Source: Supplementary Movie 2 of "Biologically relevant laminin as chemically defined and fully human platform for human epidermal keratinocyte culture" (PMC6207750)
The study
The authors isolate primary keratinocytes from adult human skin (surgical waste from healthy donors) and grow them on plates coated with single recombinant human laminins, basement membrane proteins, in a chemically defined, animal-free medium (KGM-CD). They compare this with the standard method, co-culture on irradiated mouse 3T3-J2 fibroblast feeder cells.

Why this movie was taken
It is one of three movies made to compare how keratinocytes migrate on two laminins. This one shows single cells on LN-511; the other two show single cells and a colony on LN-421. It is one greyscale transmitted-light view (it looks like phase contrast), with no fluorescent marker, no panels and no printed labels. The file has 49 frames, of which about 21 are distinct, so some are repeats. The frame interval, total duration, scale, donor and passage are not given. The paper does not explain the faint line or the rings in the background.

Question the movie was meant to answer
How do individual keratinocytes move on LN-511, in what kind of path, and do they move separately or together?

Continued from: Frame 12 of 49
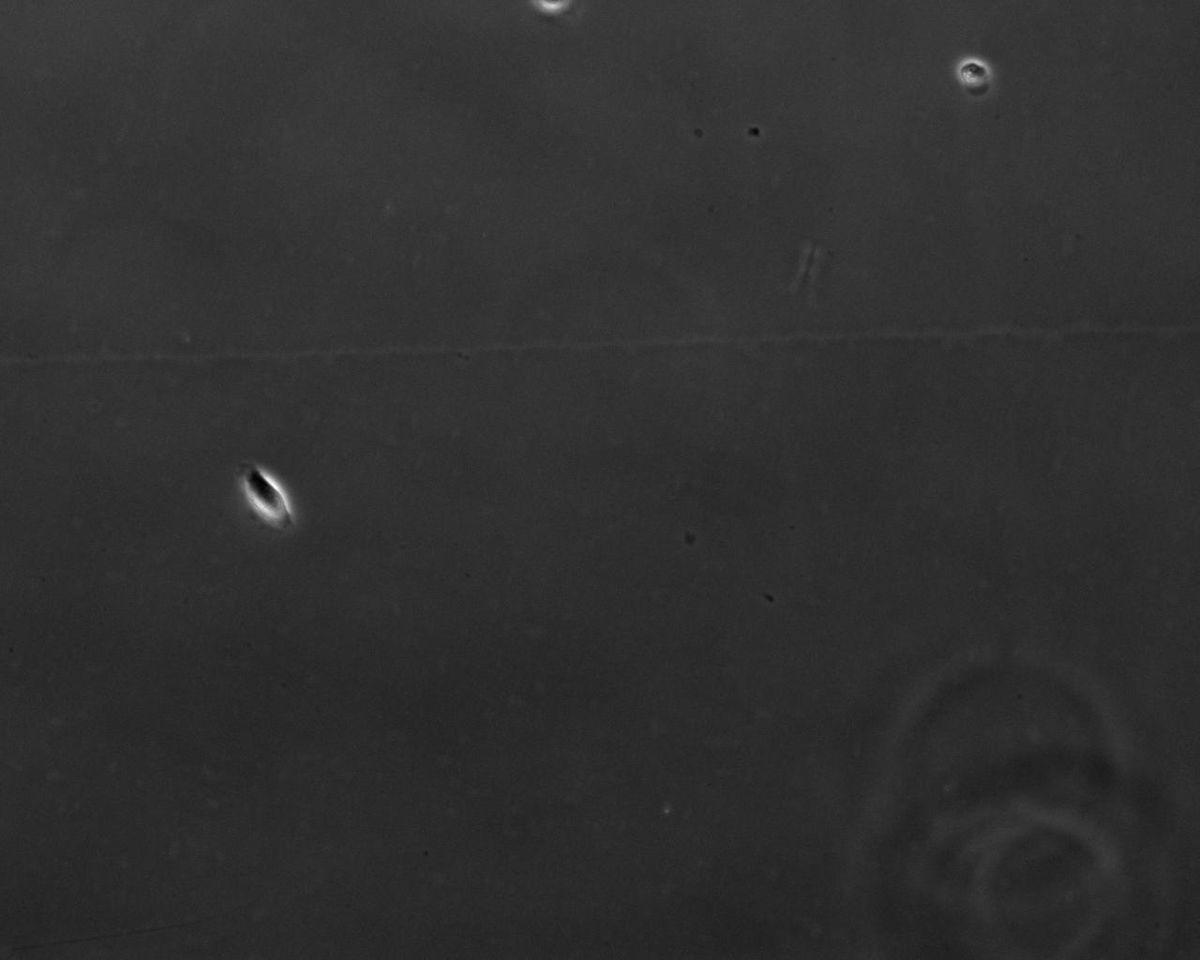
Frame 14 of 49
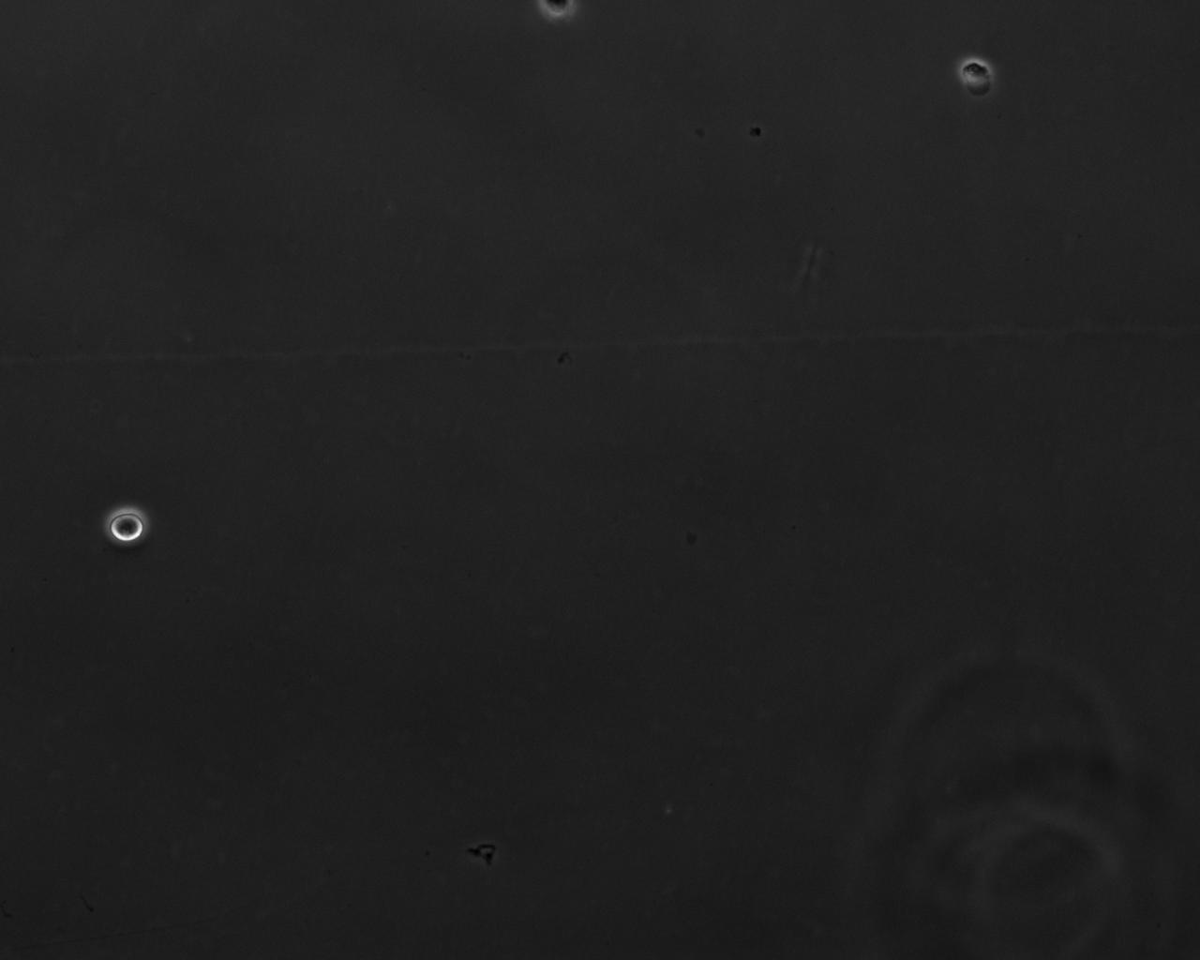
The gliding keratinocyte has drawn in its polarised body and rounded up. It first travelled broadside for about another body length with its outline almost unchanged, though its core lost contrast as if the body were thickening, and then became a smooth, refractile sphere with no visible lamella. My last note called any loss of grip minor; the brighter front there was probably the start of this rounding. Myosin contraction of the cortex has probably outcompeted front spreading as integrins released LN-511.

The cell still ended about as far from its previous position as in earlier steps, on a heading swung about forty degrees further the same way. It may have crawled until late and then rounded, or shifted passively once its grip weakened. A brief loosening like the right cell's, entry into mitosis or detachment could all explain the shape; re-spreading, two daughters or drifting would separate them.

The cell at the upper edge shows a little more of its body, and the round cell remains in place.

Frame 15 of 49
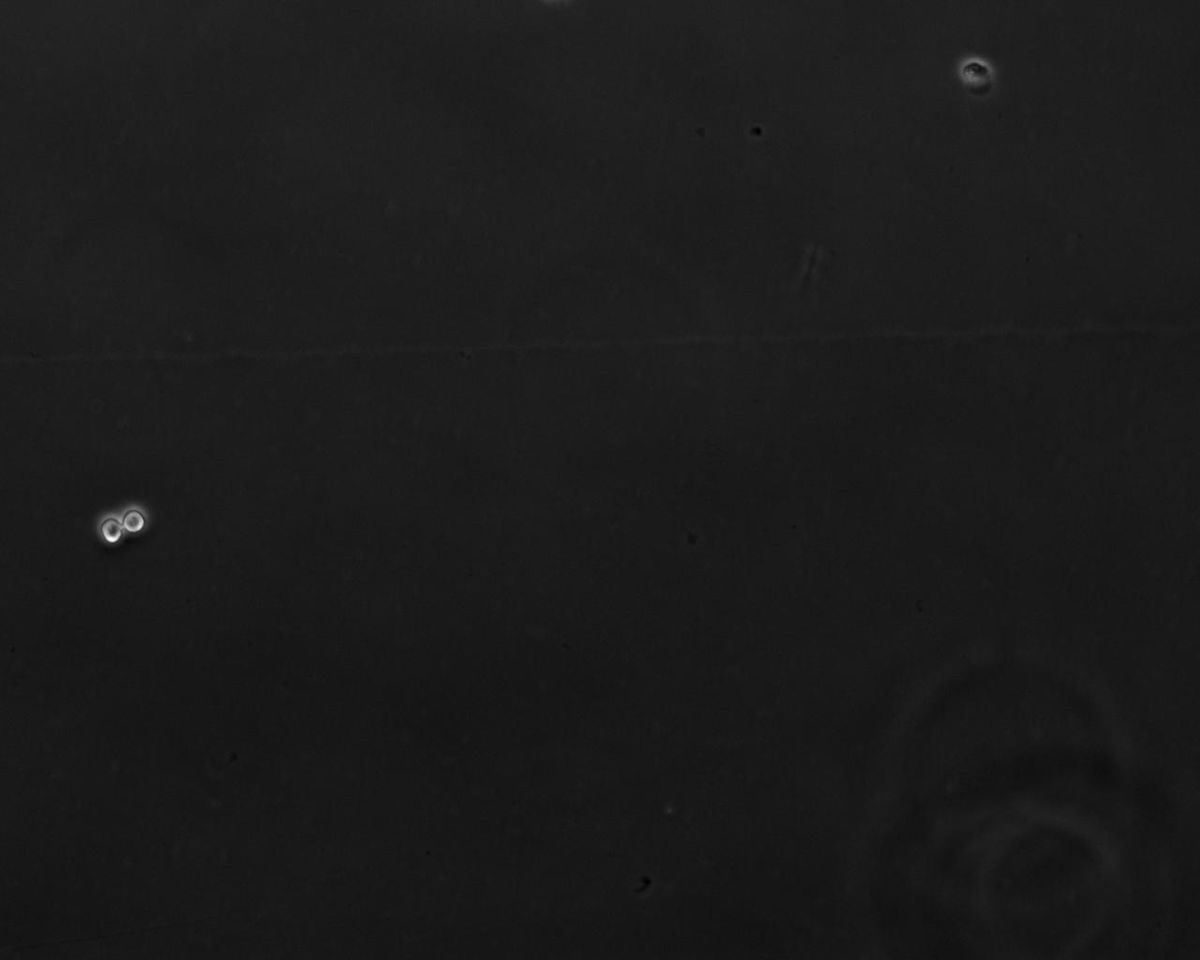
The gliding keratinocyte has divided: where one sphere stood, two smooth, rounded daughters of similar size now sit side by side, joined at a narrow waist. That settles the earlier question. The rounding was mitotic, so my idea that cortical contraction simply outcompeted front spreading should give way to a cell-cycle programme in which Cdk1 dismantles most adhesions and stiffens the cortex. Each daughter is clearly smaller than the parent, and no other cell was close enough to have joined it, which argues against an encounter. Smooth outlines without blebs argue against apoptosis.

An actomyosin ring has probably pinched the cell between separated chromosomes, although a thin bridge may still link the daughters. The pair's midpoint barely moved, so migration has paused, and some residual attachment to LN-511 probably kept the cell in place. Neither daughter shows a lamella yet. Their contact comes from birth and does not show attraction or cadherin adhesion; whether they stay together or part is the next test.

The cell at the upper edge has almost left view, and the round cell remains in place.

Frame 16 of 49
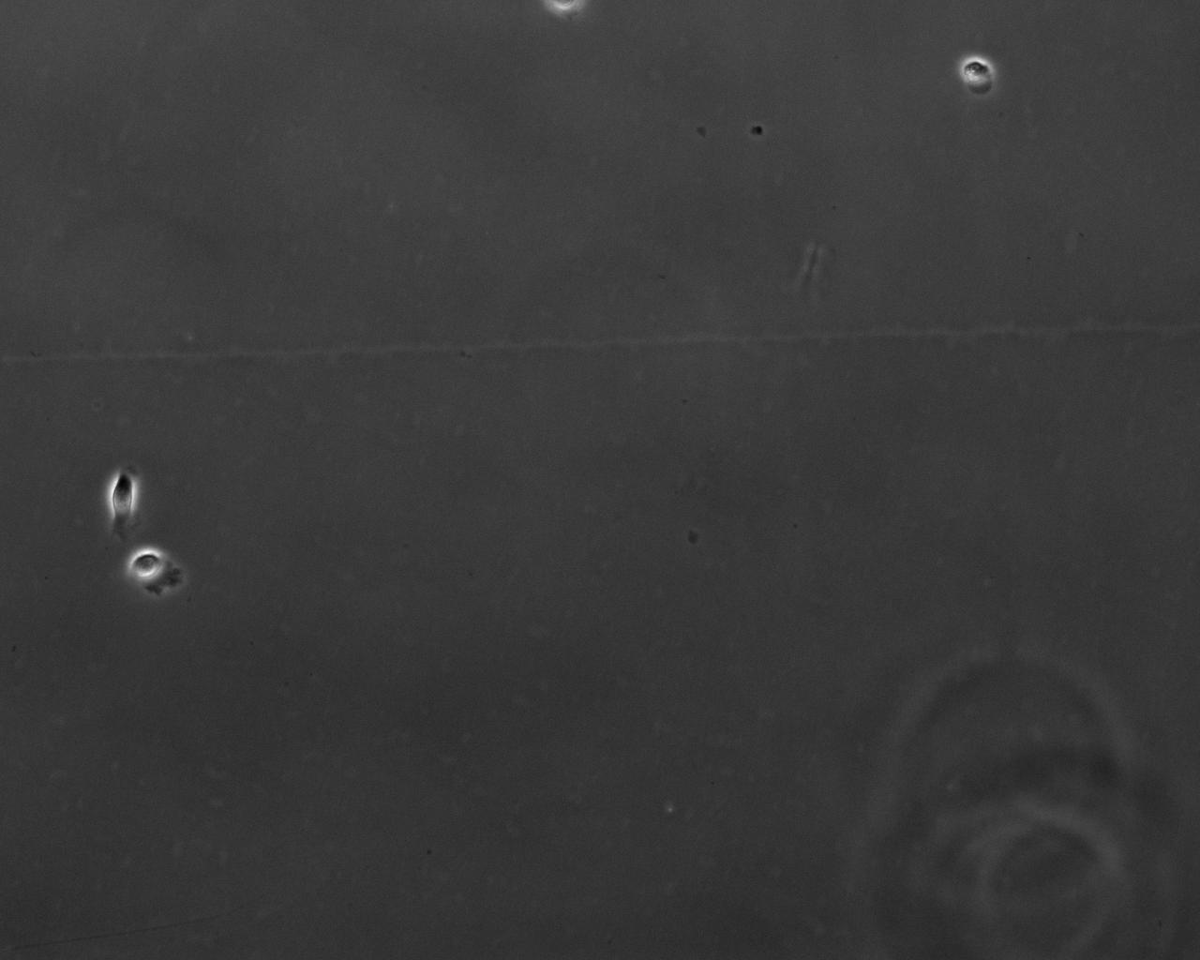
Both daughter keratinocytes have regained their grip on LN-511 and pulled apart, so even sisters born in contact do not stay joined here. Their centres are now roughly three times further apart, on opposite sides of the division site, with a small gap between the cell bodies. That outward movement suggests that each daughter's own traction separated them, although a fine bridge could remain unresolved. The fall in Cdk1 activity at mitotic exit has probably let integrin adhesions reform and Rac-driven actin assembly resume.

The lower daughter is still thick and rounded, but it has extended a ragged, thin lamella on the side facing away from its sister. The upper one has spread further into a tapered body with thin extensions at both ends; the extension toward its sister could be a trailing tail or a second protrusion. Its front is therefore uncertain, and neither has yet shown the parent's broadside glide.

The cell at the upper edge has partly returned, and the round cell remains in place.

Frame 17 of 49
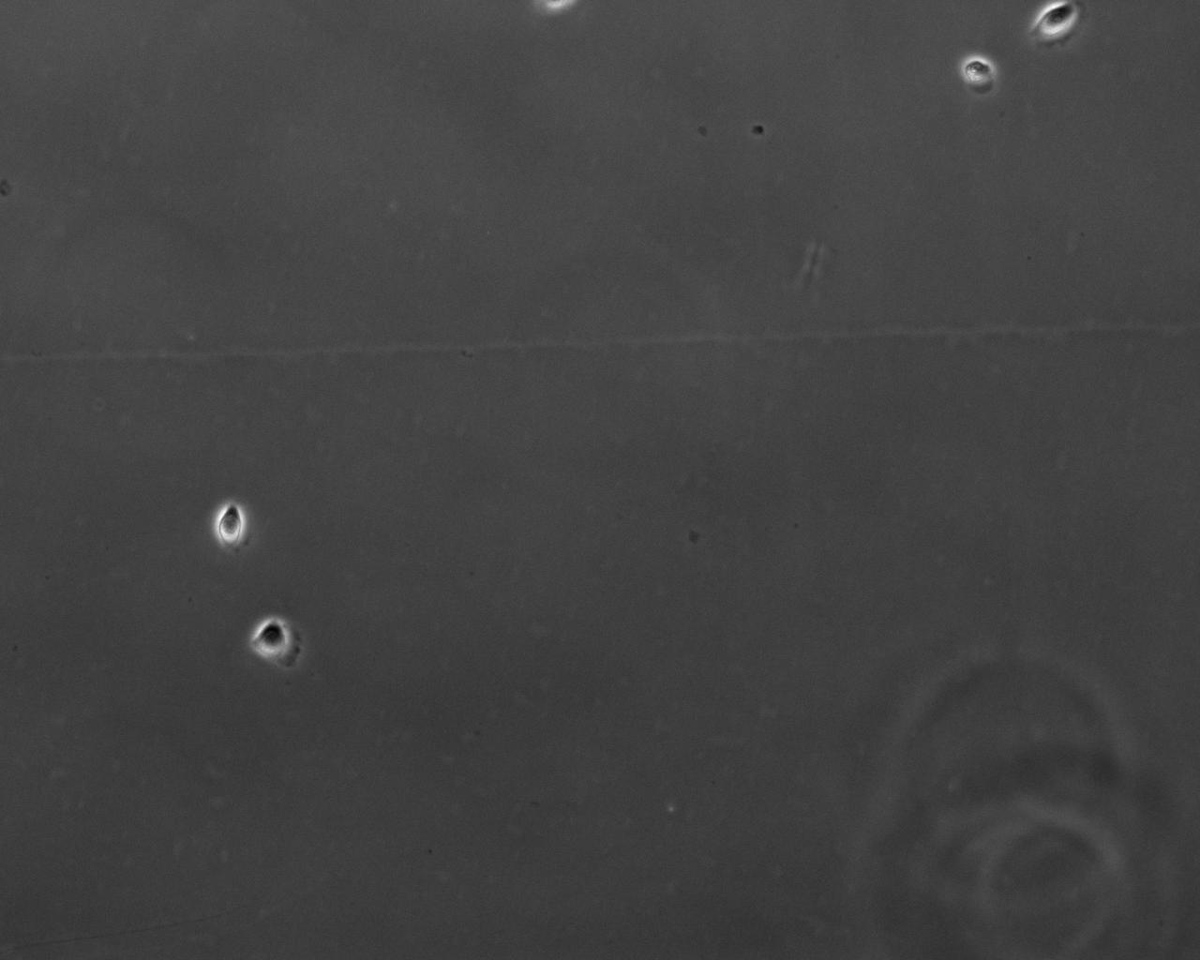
Both daughter keratinocytes have resumed crawling, each covering about two of its own short body lengths, so the pause for division was brief. The lower daughter travelled toward the side where its ragged lamella lay and still carries a thin fringe there, so that first protrusion became its front. The upper daughter moved almost broadside, as its parent did. This corrects my last note: the extensions at its ends marked the sides of the body, and neither was the front or tail.

The sisters headed the same general way on diverging paths, and the gap between them has widened. Their similar headings could reflect polarity cues inherited from the parent, or chance. Passive drift is less likely, since the fixed marks and round cell stayed put and the sisters moved unequally. Both remain compact with bright halos, so rapid movement on LN-511 evidently does not require full spreading.

Another tapered cell has entered near the round cell; it may be a returning or a new one.

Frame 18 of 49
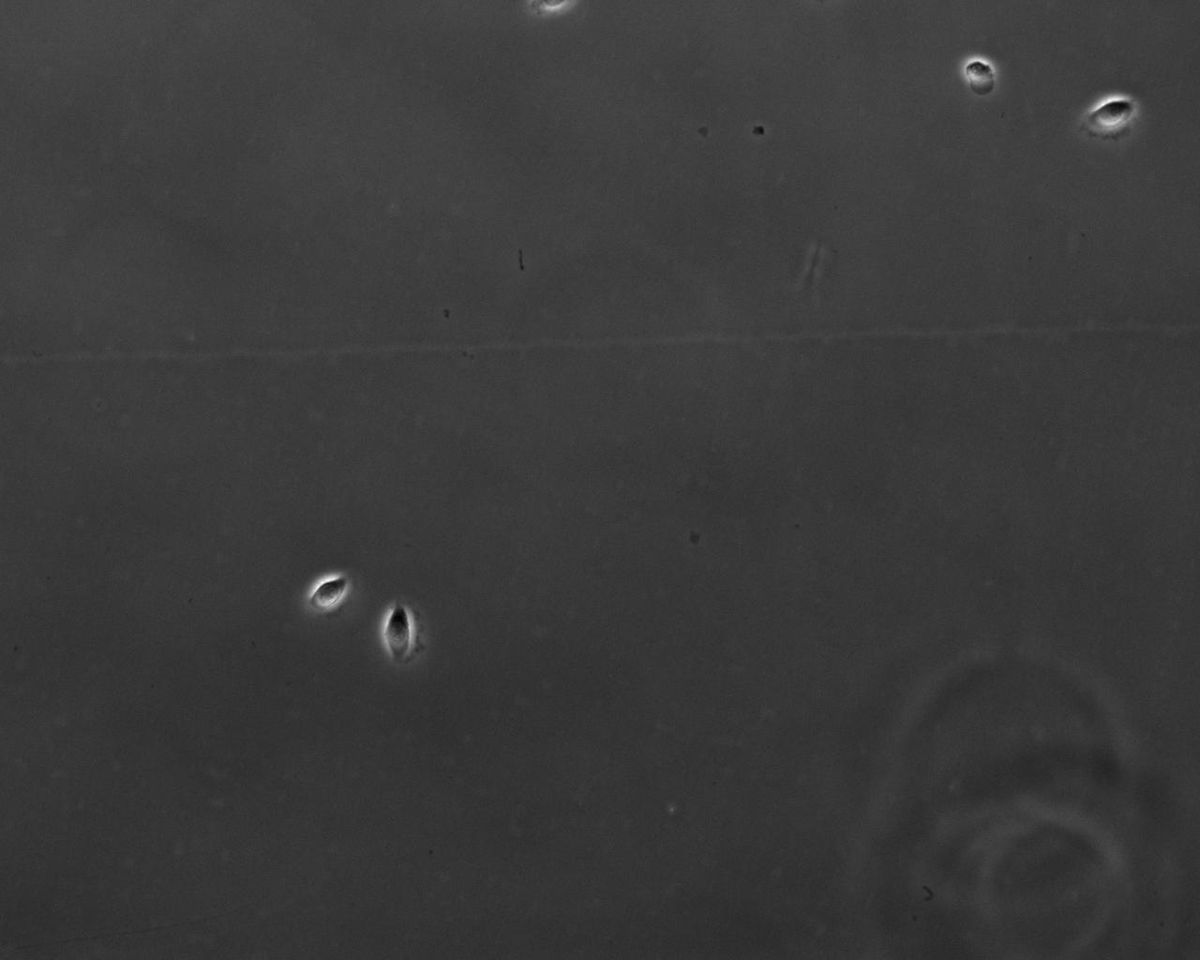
Both daughters have resumed the parent's broadside glide. The lower one, thick and rounded a step ago, has drawn out across its path and travelled about two body lengths with a ragged lamella along its forward flank. Its new front has probably widened by recruiting actin assembly and fresh LN-511 adhesions from end to end, so this polarity can be rebuilt soon after mitosis.

The upper daughter covered a similar distance, but its long axis swung round as its path bent toward its sister's. The gap between them narrowed by about a third, so the divergence I noted did not last. Crossing paths explain the approach as well as attraction does, and they remain separate.

The tapered cell near the round one is also a glider: it passed without contact and advanced roughly two body lengths, a thin fringe on its forward flank. The round cell stayed put, and the edge cell barely moved.

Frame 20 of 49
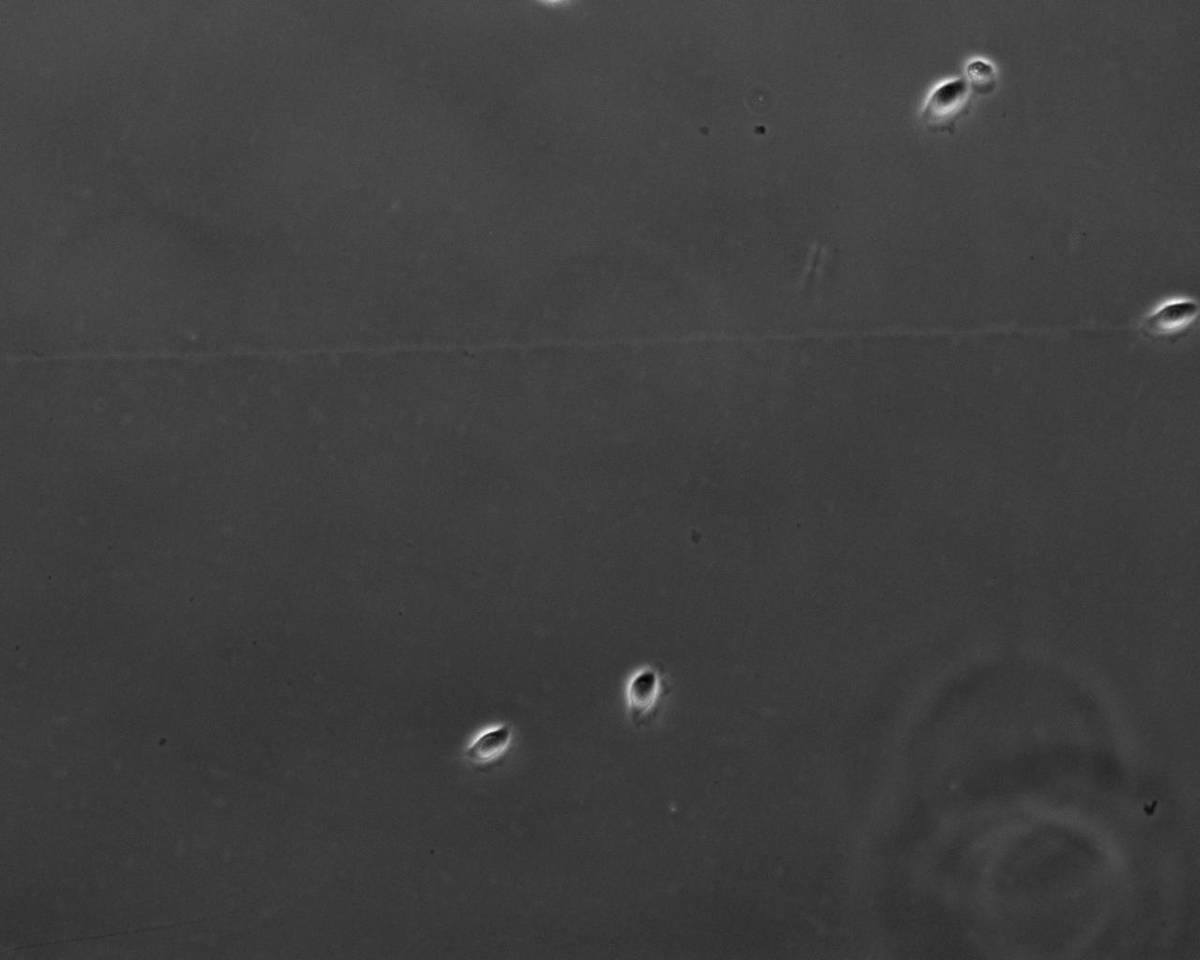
The sister keratinocytes are moving apart, each holding its own heading. Over two steps, both glided broadside on almost straight paths, about two body lengths per step, and the distance between them doubled. Their brief approach therefore looks like crossing paths, and I see no sign of attraction. The lower sister, now ahead, keeps a ragged lamella on its forward flank, so the polarity rebuilt after mitosis is stable, probably through continued local actin assembly and fresh LN-511 adhesion.

The tapered glider was equally straight and is now reaching the faint line near the edge of view.

Another glider has entered from above, travelling broadside until one end touched, or nearly touched, the stationary round cell. The round cell was not pushed aside, so it must be at least weakly attached. The glider's fringe still faces its direction of travel, with no recoil yet. Its path probably just led it there; whether the pair sticks will test for lasting adhesion.

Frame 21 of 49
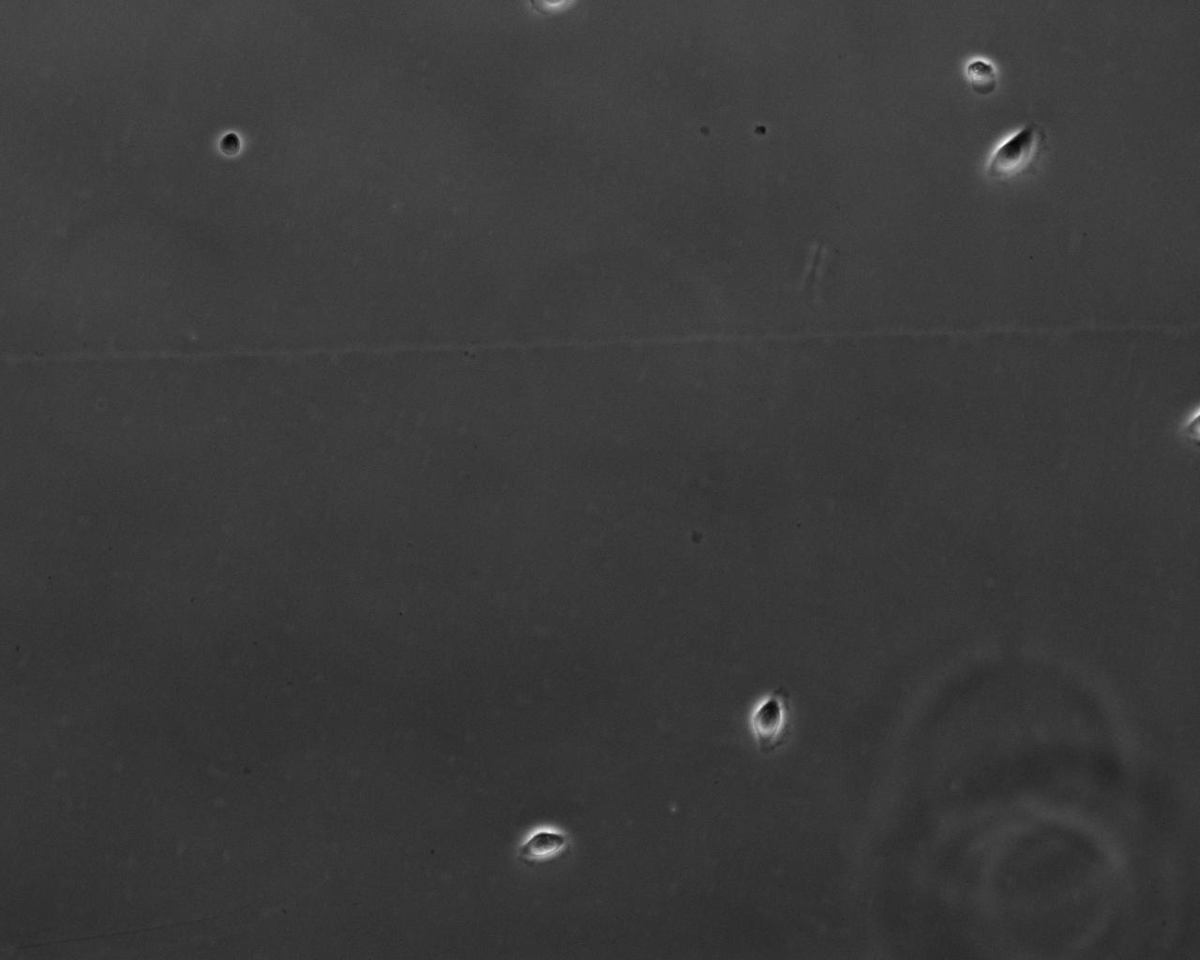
The glider that met the round keratinocyte has left it without sticking. It moved on broadside, covering more than a body length past its neighbour, and is now drawn out longer across its path, so it kept its spreading and traction. The round cell stayed where it was and was not towed along, which argues against a firm cadherin junction. Contact was probably brief, and an unspread, possibly dying cell may be a poor adhesion partner, so this is a weaker test than two active cells would give.

The sisters each advanced about two body lengths, and their separation grew by roughly half. The leader kept its forward lamella, while the other's long axis turned slightly, still broadside. The tapered glider crossed the faint line and has nearly left view.

A small, smooth round body has appeared far from any cell. Lacking a lamella, it probably drifted in from the medium and may be a loose cell or fragment.

